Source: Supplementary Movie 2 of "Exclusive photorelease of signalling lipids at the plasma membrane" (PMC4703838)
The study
The authors make light-sensitive (caged) fatty acids that load into different cell membranes, release the fatty acid with a flash of laser light, and test how the site of release affects signalling in cultured β-cells and brain slices.

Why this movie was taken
It is an example of releasing arachidonic acid at the plasma membrane. The cells are MIN6, a mouse insulinoma β-cell line, kept in 20 mM glucose at 37 °C and loaded with compound 5 (label "Comp 5"), arachidonic acid on a sulfonated coumarin cage designed to stay at the outer plasma membrane. Cells were transfected with the calcium sensor R-GECO (brighter when calcium rises); the single grey channel is presumably R-GECO, although the file does not say so. One confocal field; the printed clock runs from 00:00 to 59:48, read as min:s, about 12 s per distinct frame (each apparently shown twice). Uncaging is at 15:00, as printed. No scale bar; magnification not stated.

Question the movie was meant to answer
Does calcium activity in these cells differ before and after arachidonic acid is released at the plasma membrane, and if so, how and for how long?

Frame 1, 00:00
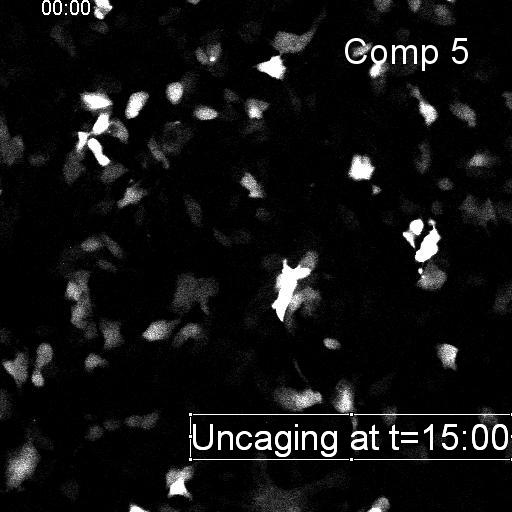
MIN6 β-cells couple glucose to calcium: as they metabolise sugar, the rising ATP/ADP ratio closes K-ATP channels, the membrane depolarises, voltage-gated calcium channels open and calcium entry drives insulin secretion. In 20 mM glucose, as here, such cells typically fire repeated calcium oscillations, which neighbours can share through gap junctions. Arachidonic acid can act on this machinery from the outer membrane, through the fatty-acid receptor GPR40 (Gq, IP3 and release from the ER), or by modulating potassium and calcium channels. The cage should hold it inactive at the plasma membrane until the flash at 15:00, so the test is whether local release changes the oscillations already running.

At this baseline moment, the cells that express sensor, presumably R-GECO, are scattered singly and in small clusters. The dark spaces between them probably hold untransfected cells as well as gaps. The cells differ widely, from barely visible to saturated, even within one cluster. One frame cannot say whether a bright cell is caught at a calcium peak or simply carries more sensor; changes within each cell over time will separate these. The saturated cells could hide further rises, so the dim and intermediate cells will be the better reporters.

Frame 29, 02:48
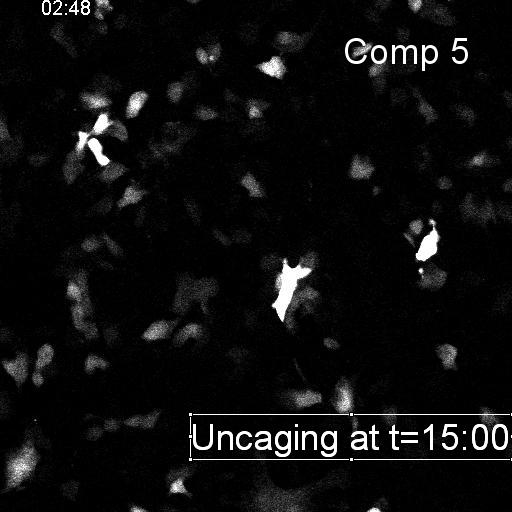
Many of the β-cells leave a high-calcium state in this interval, well before any arachidonic acid is released, so they are already active at baseline. Roughly half of the readable cells are above their resting level in the first minute, but fewer than one in five by the third. Several cells that were bright at the start were therefore near a calcium peak, not just rich in sensor. The isolated cell to the right of centre fades mostly between 01:06 and 01:30. In the cluster below it, one small cell declines steadily from about 01:00 to 01:54, while the one at the cluster's tip weakens only partly. The triangular cell near the top fades, then brightens again by 02:48.

Uneven timing and this recovery argue against bleaching or focus drift as the whole explanation. They fit calcium channels closing as cells repolarise, with pumps then clearing calcium, and one cell firing again. The two cluster cells part company although they sit side by side, so they are probably not tightly coupled, and the field does not move as one wave. With so many cells declining, they may also be settling after handling or the start of imaging. Cells that remain saturated cannot be read.

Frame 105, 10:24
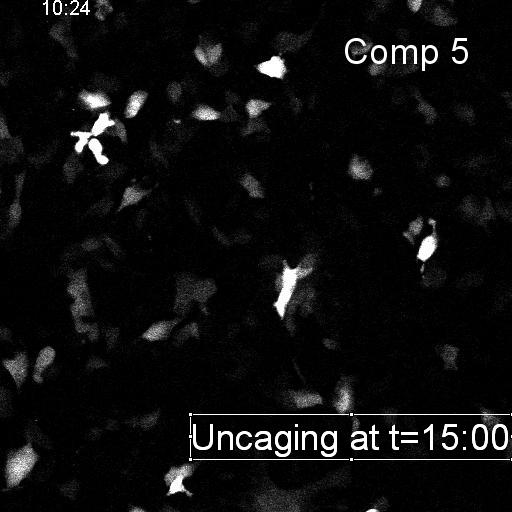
The β-cells keep cycling through calcium rises and falls with the arachidonic acid still caged, so spontaneous oscillation is the baseline that uncaging must change. The field is quiet at first, with less than a tenth of cells high at any time between 03:00 and 09:00. The triangular cell near the top is high at 04:06, lower at 05:18, high at 06:36, low by 09:06 and saturated at 10:24. The angular cell above the centre holds one bout from about 07:00 to 08:24. These fit bouts of calcium entry lasting a minute or more, followed by clearance.

Between 09:06 and 10:24 several cells in the upper left cluster brighten with the triangular cell and others between them. Gap junctions, perhaps through unlabelled neighbours, or a secreted signal such as ATP could link them; coincidence is also possible. Most cells at right stay dim, although the isolated cell right of centre spikes briefly around 09:42, so the rise is mainly regional, and a field-wide focus shift is unlikely.

This return of activity weakens the idea that cells were simply settling after handling, though it may still apply to those that stay dim.

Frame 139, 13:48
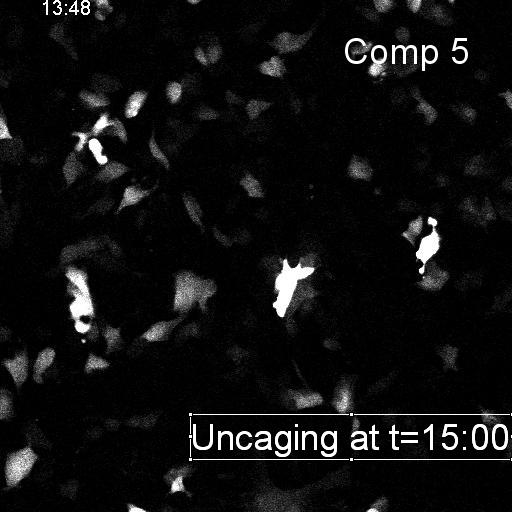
The β-cells step up their activity in this interval, each through its own bout of calcium entry and clearance, with arachidonic acid still caged. About 26 of 86 readable cells begin a bout within a minute of 11:48, the largest baseline group rise after the opening minutes. The angular cell above the centre is bright from about 11:24 to 12:42 and dim again by 13:12. A slender cell beside the upper left cluster peaks near 12:06, fades, and brightens again by 13:48. In the column of cells at lower left, the lower cell saturates from 12:54 to 13:12, sags at 13:30 and saturates again at 13:48, so it fires two bursts in quick succession; the upper cell joins at about 13:12.

The cells that rose together earlier come down separately: one dims by 12:06, the triangular cell near the top by 13:12, and one cluster cell remains saturated. This argues against tight electrical coupling across that region. Cells at upper right brighten at 11:30, so the settling explanation weakens there too.

With baseline activity this strong and uneven, isolated brightenings after the flash will prove little; a lipid effect should appear as a coordinated or lasting change across many cells.

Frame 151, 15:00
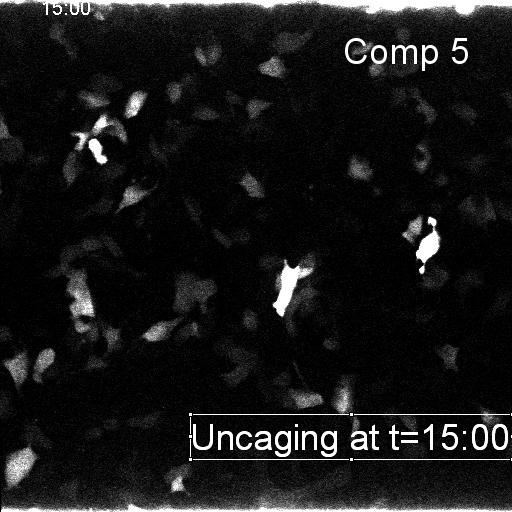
Just before the flash, the β-cells are mostly coming down from calcium bouts, so arachidonic acid will reach a population that is largely quiet: only 10 to 13 of 86 readable cells are still above rest. In the lower-left column the upper cell drops abruptly between 14:00 and 14:12, while the lower cell clears gradually until 14:54; they end their bouts differently, so coupling between them is partial. The left half of the broad cell beside them falls by about 14:18. Meanwhile, an oval cell near the top and one touching the saturated cell at right fire short bouts around 14:24 that last 10 to 20 seconds, two or three samples at the 6-second frame interval; shorter spikes are probably missed.

At 15:00 the uncaging light raises the background and whitens the field edges. Most cells barely change beyond that background, though the lower cell of the column and a few faint cells brighten clearly. There is no shared calcium rise yet, which says little against a lipid effect, since receptor signalling and IP3-driven release typically take seconds or longer.

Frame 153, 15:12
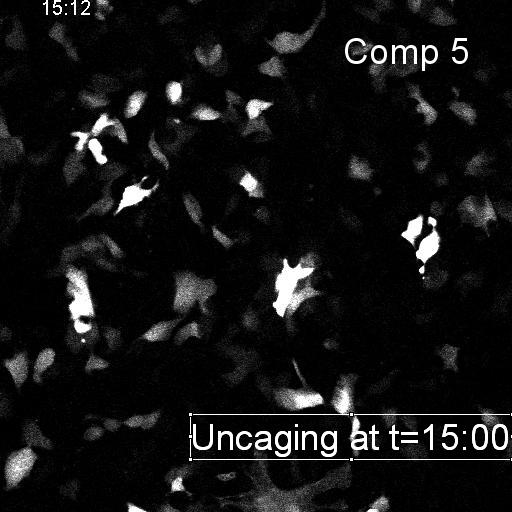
The β-cells mount a fast, widespread calcium rise within seconds of the flash, far more coordinated than any baseline group rise. Readable cells above rest go from 13 of 86 to 58 by 15:12, and about 50 start rising within half a minute, against 16 at most in the settled baseline. By 15:06 the pointed cell below the upper left cluster and the lower-left column saturate, as does the partner of the saturated cell at right, while several faint spindle cells become visible. Others join by 15:12, including the angular cell above the centre and one near the top, so the onset is staggered.

This timing suits arachidonic acid acting where it is freed, probably on GPR40 with IP3-dependent ER release; the source laboratory implicated GPR40 with an inhibitor (PMC10077588). Direct channel modulation is not excluded here. Several cells barely change, so responsiveness varies.

Light can brighten R-GECO without calcium, but in purified protein that decays with a half-life of a second or less (PMC3586699), too short for a rise still growing at 15:12. In the companion movie of release at internal membranes, about 30% of quiet cells rise after the flash, against 70% here. Light alone therefore explains this response poorly, though with no light-only movie, part of it could still be non-specific.

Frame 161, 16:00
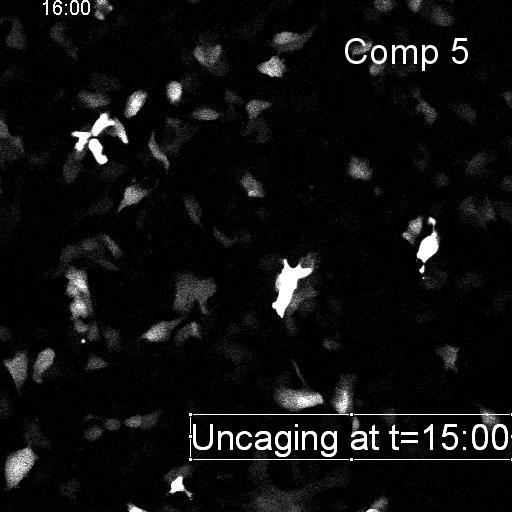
Calcium in many β-cells now falls back from the post-flash peak, so the first response is a transient rather than a sustained high state. Cells above rest go from 58 of 86 at 15:12 to 33 at 16:00, so a little over half of the peak number are still raised about a minute after the flash. The angular cell above the centre drops by 15:30, and so does the short spindle cell near it, whereas the longer spindle cell keeps spiking until about 15:54. The partner of the saturated cell at right and the pointed cell below the upper left cluster follow by about 15:42, while the lower-left column fades more gradually and is still raised at 16:00.

These cell-by-cell declines fit pumps clearing calcium once release or entry stops, probably as IP3 falls, channels inactivate or cells repolarise. Freed arachidonic acid may also be diluting into the medium or being taken up and metabolised. The staggering makes a uniform light artefact less likely.

Not every cell falls silent: one above the column brightens at 15:30 and again at 15:54, and the arched cell at the cluster's right edge only peaks at about 15:36 and is still high at 16:00. A lasting effect on oscillations needs longer observation.

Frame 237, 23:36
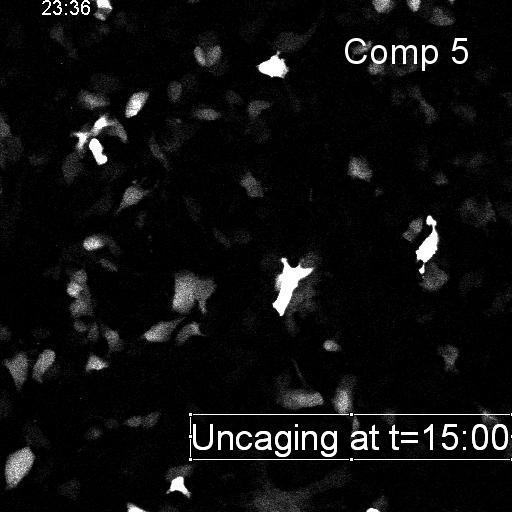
After the post-flash transient, the β-cells return to sparse, separate calcium bouts, so the coordinated response is over but oscillation is not abolished. The number of raised cells is back to its pre-flash level by about 16:36, making the shared response roughly one and a half minutes long. The cells of the upper left cluster decline between 16:00 and 17:18 apart from one still saturated, although the arched cell makes small further rises between 19:36 and 22:00; the oval cell to their right also falls and stays dim. Other cells still fire: the triangular cell near the top is high from 17:18 to 19:48, low by 21:06 and saturated again at 23:36, the top of the column spikes at 18:30, the slender cell is high again at 21:06 and 22:18, and the cell below the saturated one at right fires repeatedly from 17:36.

The "broad cell" is probably two cells, since its left half brightens alone by 22:18.

From 18:00 to 24:00 about 12% of readable cells are high at a time, between the early baseline (8%) and the busier minutes before the flash (23%). This scattered firing fits intact glucose-driven entry. A lull or mild receptor desensitisation could explain it; suppression by the lipid need not be invoked.

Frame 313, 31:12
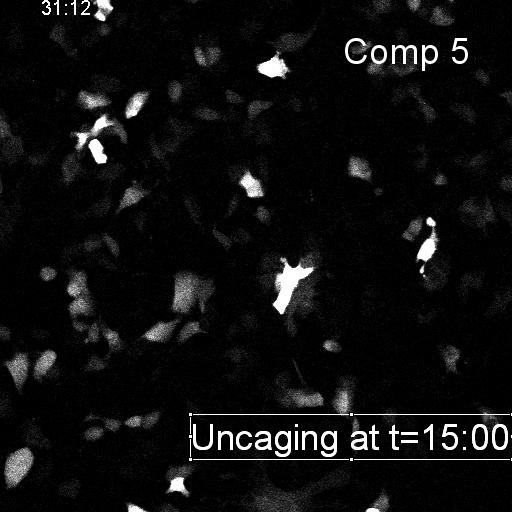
The β-cells become more active again 9 to 16 minutes after the flash, with staggered bouts across the field but no second rise locked to release. At right of the upper left cluster, an oval cell fires from 23:48 to about 25:42 and the wedge-shaped cell beside it from 24:42 to 26:06, so their bouts overlap but start nearly a minute apart; the lower-left column also peaks at 24:18 to 25:00. Later bouts come from the arched cell at the cluster's right edge (25:00 to 27:00), the slender cell at 27:24, a spindle cell further below from about 28:00 and the angular cell above the centre at 31:12. The triangular cell near the top stays high except for a dip at 29:24 to 29:54.

The cluster's renewed activity, including its uppermost cell from about 28:12, argues against lasting channel block or desensitisation there. The left half of the "broad cell" falls by 24:54 and rises alone at 31:12, supporting two cells. A faint cell left of the column brightens and becomes rounded between 26:00 and 28:42, and stays lit; unlike the oscillating cells it does not clear, so it may be damaged or simply have moved into focus.

About a fifth of readable cells are high at a time, so glucose-driven entry is clearly intact.

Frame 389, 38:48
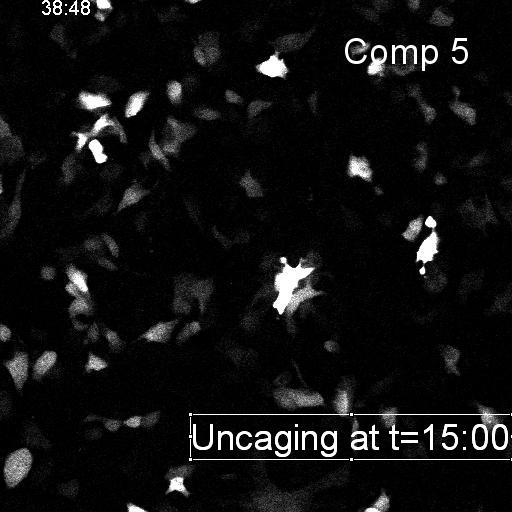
The β-cells show clear regional activity 20 minutes after the flash. At 35:00 the arched cell of the upper left cluster saturates while two cells further right are high; one of these stays high to 36:18, and a small oval cell between joins then. This resembles the pre-flash group rise at 10:24. Gap junctions or secreted ATP could again link these cells, or chance. Touching cells at upper right start a bout of about three minutes near 35:12, and the isolated cell right of centre and the partner of the saturated cell fire again from about 37:30, each for the first time in many minutes.

Other bouts remain local. The slender spindle cell right of the cluster rises by 32:30, falls by 36:18 and rises again by 37:30, its broader neighbour joining at 33:42, 35:00 and 38:48. The angular cell above the centre falls between 32:30 and 35:00, the triangular cell dips around 37:00 and recovers, and an elongated cell beside the saturated central one brightens from about 37:00.

Glucose-driven entry probably sustains this. Most freed arachidonic acid has probably been metabolised or incorporated into lipids by now. There is no lasting suppression; whether firing is now more frequent than without the lipid cannot be told from one field.

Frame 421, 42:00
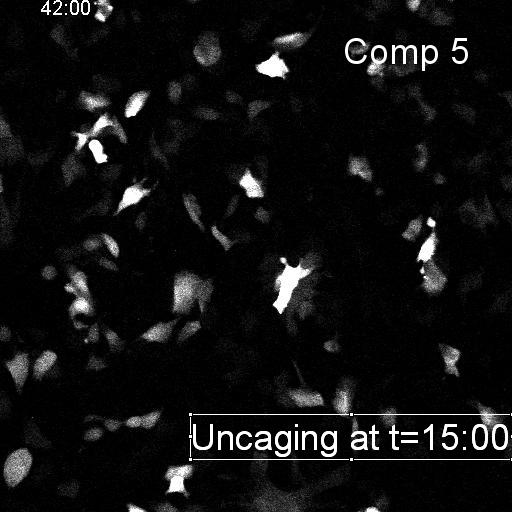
Without another flash, the β-cells produce an overlapping round of calcium rises, probably from glucose-driven depolarisation. About 18 of 86 readable cells start a bout within a minute around 41:24, similar to the round near 34:48 and smaller than the pre-flash one near 11:48. The neighbour of the triangular cell near the top rises from 41:00, the left half of the "broad cell" and the cell below the saturated one at right follow, and the upper central spindle cell by 41:36. By 42:00 the pointed cell below the upper left cluster, the angular cell above the centre and a second spindle cell have joined. Recruitment over about a minute could reflect gap junctions, secreted ATP or chance overlap.

Other cells follow their own course: the slender cell and its neighbour fade by 40:24, while the lower cell of the lower-left column saturates from about 40:00 to 41:30 and then declines. Opposite changes argue against a focus shift.

The pointed and spindle cells also responded to the flash, so these cells can rise nearly together spontaneously. The flash response still stands apart: about 50 cells started rising within half a minute then, against about 12 here.

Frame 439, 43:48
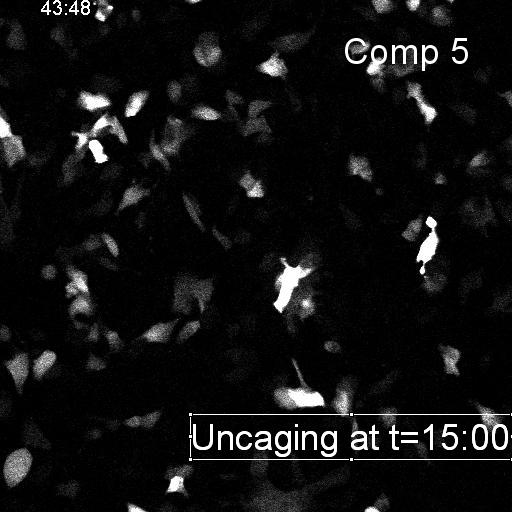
The joint calcium rise breaks up over one to two minutes as its members repolarise and clear calcium separately, while other β-cells begin their own bouts. The pointed cell below the upper left cluster is already falling at 42:18, the second spindle cell drops by 42:48, and the upper central spindle cell keeps firing to about 43:36. The angular cell above the centre turns out to have two parts that behave as separate cells: the upper part dips for some 15 seconds at 43:00, refires and falls by 43:42, while the lower part stays high throughout.

The upper cell of the lower-left column fires from 43:00 and is still active at 43:48, with only weak change in the lower one. Just above the column, one of two adjoining cells stays raised and flickers through most of the interval while the other fires single brief spikes, so touching cells follow different rhythms. Beside the saturated central cell, a compact cell starts a slow brightening at about 43:00. By 43:48 the uppermost cluster cell, cells to the cluster's right and a spindle-shaped pair at upper right have brightened.

This turnover favours overlapping individual oscillators with patchy coupling, probably driven by glucose. Late group activity therefore need not reflect arachidonic acid.

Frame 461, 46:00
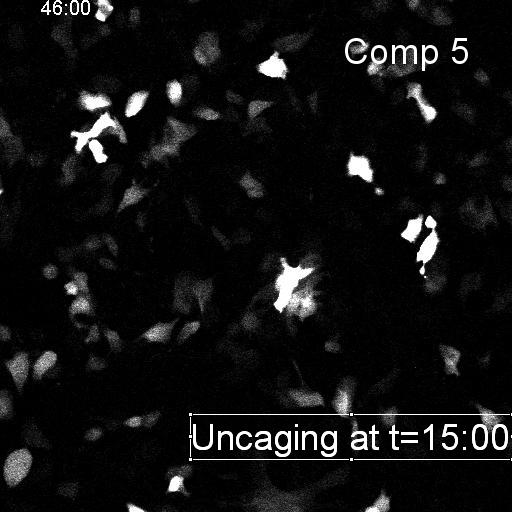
The β-cells are firing in two modes: some hold high calcium for a minute or more, while others spike briefly. The triangular cell near the top and an oval cell right of the upper left cluster rise by 44:30 and are still high at 46:00. The isolated cell right of centre follows by 44:54, the partner of the saturated cell at right by 45:18 and the arch of the upper left cluster by 45:36, and all three also stay high. By contrast, a small spindle cell above the lower-left column is bright only at 45:36, and the upper cell of the column falls by 44:30 and fires again for about 20 seconds near 45:00, while its lower neighbour stays high from 44:12 to 45:06.

Sustained depolarisation probably underlies the long bouts, with faster repolarisation in the spiking cells. Because recruitment jumps across the field and includes an isolated cell, a travelling wave is unlikely, though unlabelled neighbours could still link some cells. The partner cell also responded to the flash, so it can saturate without fresh release; its longer rise here shows that the brief post-flash transient was not its limit.

One small cell in the column turns bright and lobed from about 44:48, and the compact cell beside the saturated central one keeps brightening; neither clears like an oscillation, so calcium overload or a change in shape is possible.

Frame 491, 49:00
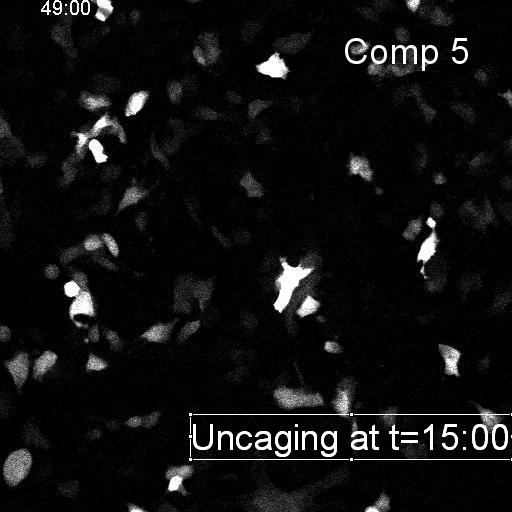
The β-cells that held high calcium now repolarise at different times, while activity builds in the lower left of the field, so the active group changes membership rather than the whole population going quiet. The oval cell right of the upper left cluster and the spindle-shaped pair at upper right drop by about 46:36, and the partner of the saturated cell at right by 47:30. The isolated cell right of centre and the arch of the cluster decline more slowly, from about 47:30 to 49:00, perhaps because their calcium channels close gradually or clearance is slower. The triangular cell stays high.

In the lower-left column, the upper cell brightens from 47:00 and is dim again by 48:00, before the lower one rises by 48:30 to 49:00. Above it, one cell fires brief separate spikes from 47:18, its neighbour only near 49:00. Weak gap-junction coupling or secreted ATP could link these cells, though independent bouts explain them equally well.

The small lobed cell in the column rounds up into a bright sphere by about 47:30 and stays saturated while its neighbours cycle. This is a change in the cell itself and not an oscillation: blebbing followed by rounding suggests injury or detachment, with entry into mitosis as an alternative.

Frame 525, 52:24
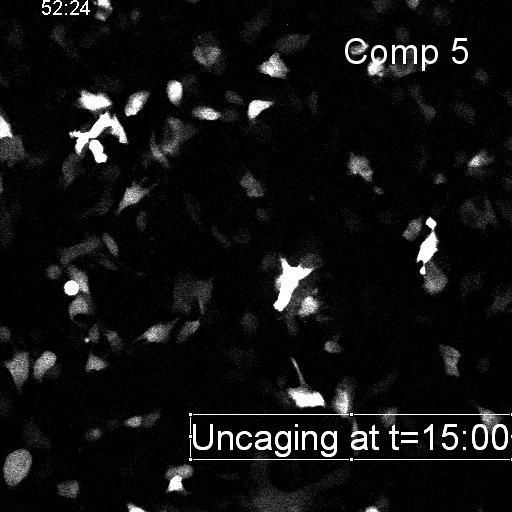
The group of active β-cells moves from the lower left of the field to its upper part. The lower-left column stays saturated from 49:36 to 50:42, then clears calcium by 51:48, apart from its small round cell. The left half of the "broad cell" completes a bout of about a minute and a half, low again by 51:18. In the upper field, an oval cell right of the upper left cluster rises by 50:06, the slender cell and its broader neighbour follow from 50:42, the uppermost cluster cell saturates from about 51:30, and the arched cell and the wedge-shaped cell further right in the same row follow by 52:00. A second oval cell between them is bright around 51:18, dims and refires. The pointed cell below the cluster fires a bout of under half a minute at 50:48 to 51:12, without the spindle cells that accompanied it near 42:00. The triangular cell falls, refires by 51:48 and falls again. This recruitment suits glucose-driven oscillators with patchy coupling, or chance.

Beside the saturated central cell, two cells lie close together. The compact one, lit since about 43:00, holds a high level without cycling. The elongated one above it fires a bout near 50:00, which spreads signal around the compact cell's outline; it had fired before, near 37:00 to 39:00.

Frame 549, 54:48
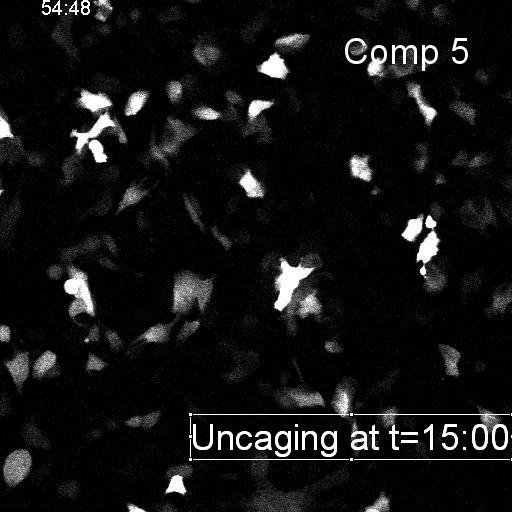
The β-cells join a new overlapping round of calcium bouts nearly 40 minutes after the flash, the broadest since the uncaging response. About 26 of 86 readable cells start a bout within a minute of 52:42, as many as in the largest pre-flash round, and nearly 40 are high at once. The pointed cell below the upper left cluster and the upper central spindle cell rise by 52:48, then the second spindle cell by 53:12. These three also rose together around 42:00, which slightly favours a weak link, perhaps gap junctions; but the second spindle cell led before the flash, and the pointed cell has since fired alone, so there is no fixed order. The wedge-shaped cell in the upper row instead dims by 53:12 and refires at about 54:36. The isolated cell right of centre and the partner at far right join by 52:48 and 53:30; the triangular cell, its neighbour, the "broad cell" and the lower-left column follow by 54:24 to 54:48. Glucose-driven entry probably suffices.

The angular cell above the centre saturates by 53:12; its upper part falls by 54:24 and refires at 54:48 while its lower part stays high, so these are probably two adjoining cells with separate endings.

The elongated cell beside the saturated central one fires again around 53:12 to 53:36, then weakens.

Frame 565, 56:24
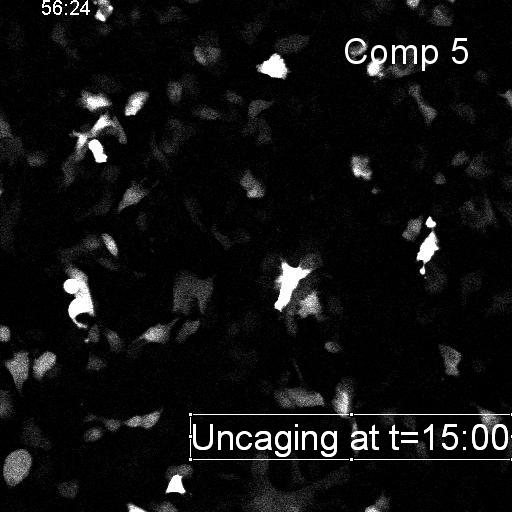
The round of overlapping bouts ends as β-cells repolarise one after another, while cells in the lower left of the field begin their own calcium rises. The wedge-shaped cell in the upper row and the upper part of the angular cell above the centre fall by 55:12, the two spindle cells by 55:36 and the oval cell right of the upper left cluster by 55:54. The partner at right and the "broad cell" decline more slowly. The triangular cell near the top stays high. The lower part of the angular cell stays raised to about 56:00, which again fits two adjoining cells.

Meanwhile the lower cell of the lower-left column saturates by 55:36 and holds. Just above it, one cell fires brief spikes, each lasting a frame or two, around 55:36 and 55:54, and its neighbour fires a similar burst near 56:18. With spikes this short, apparent turn-taking may be chance. Glucose-driven oscillators remain sufficient.

The round cell to the left of the column, lit without cycling for nearly half an hour, loses its signal within about half a minute, between 55:48 and 56:24. Neighbouring cells stay in view, so a focus change is unlikely; the cell probably detached or ruptured and lost its sensor.

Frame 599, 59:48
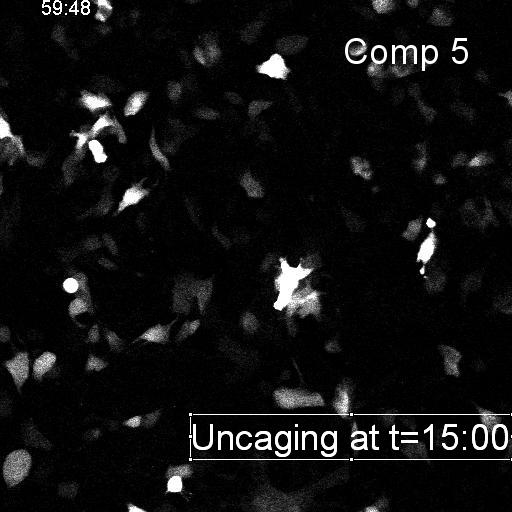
At the end of the recording, nearly 45 minutes after the flash, the β-cells enter one of their quieter phases, with only 7 to 14 of 86 readable cells high in the last four minutes, though some still fire. The oval cell right of the upper left cluster is high at 57:00 and 57:30, and the lower-left column clears between 57:00 and 58:06, except its small round cell. Of the two cells above it, one fires repeated brief spikes to 58:06, when both are bright together, so they do not exclude one another. A slender cell and left-edge cells rise by 59:12, and the pointed cell by 59:24. The elongated cell beside the saturated central one fires again by 59:12.

Near the bottom, a saturated triangular cell retracts from about 57:48 and is rounded by the end, leaving fine threads, perhaps from calcium overload or detachment.

The clearest effect of release is therefore the flash-locked rise; later firing resembles glucose-driven baseline. In the companion movie of release at internal membranes, cells mostly quieten after the flash instead, so the site of release matters. The source laboratory reports more frequent and more pronounced transients after plasma-membrane release (PMC10077588); this one field, whose baseline was already rising, cannot establish that, and a light-only control is still needed.

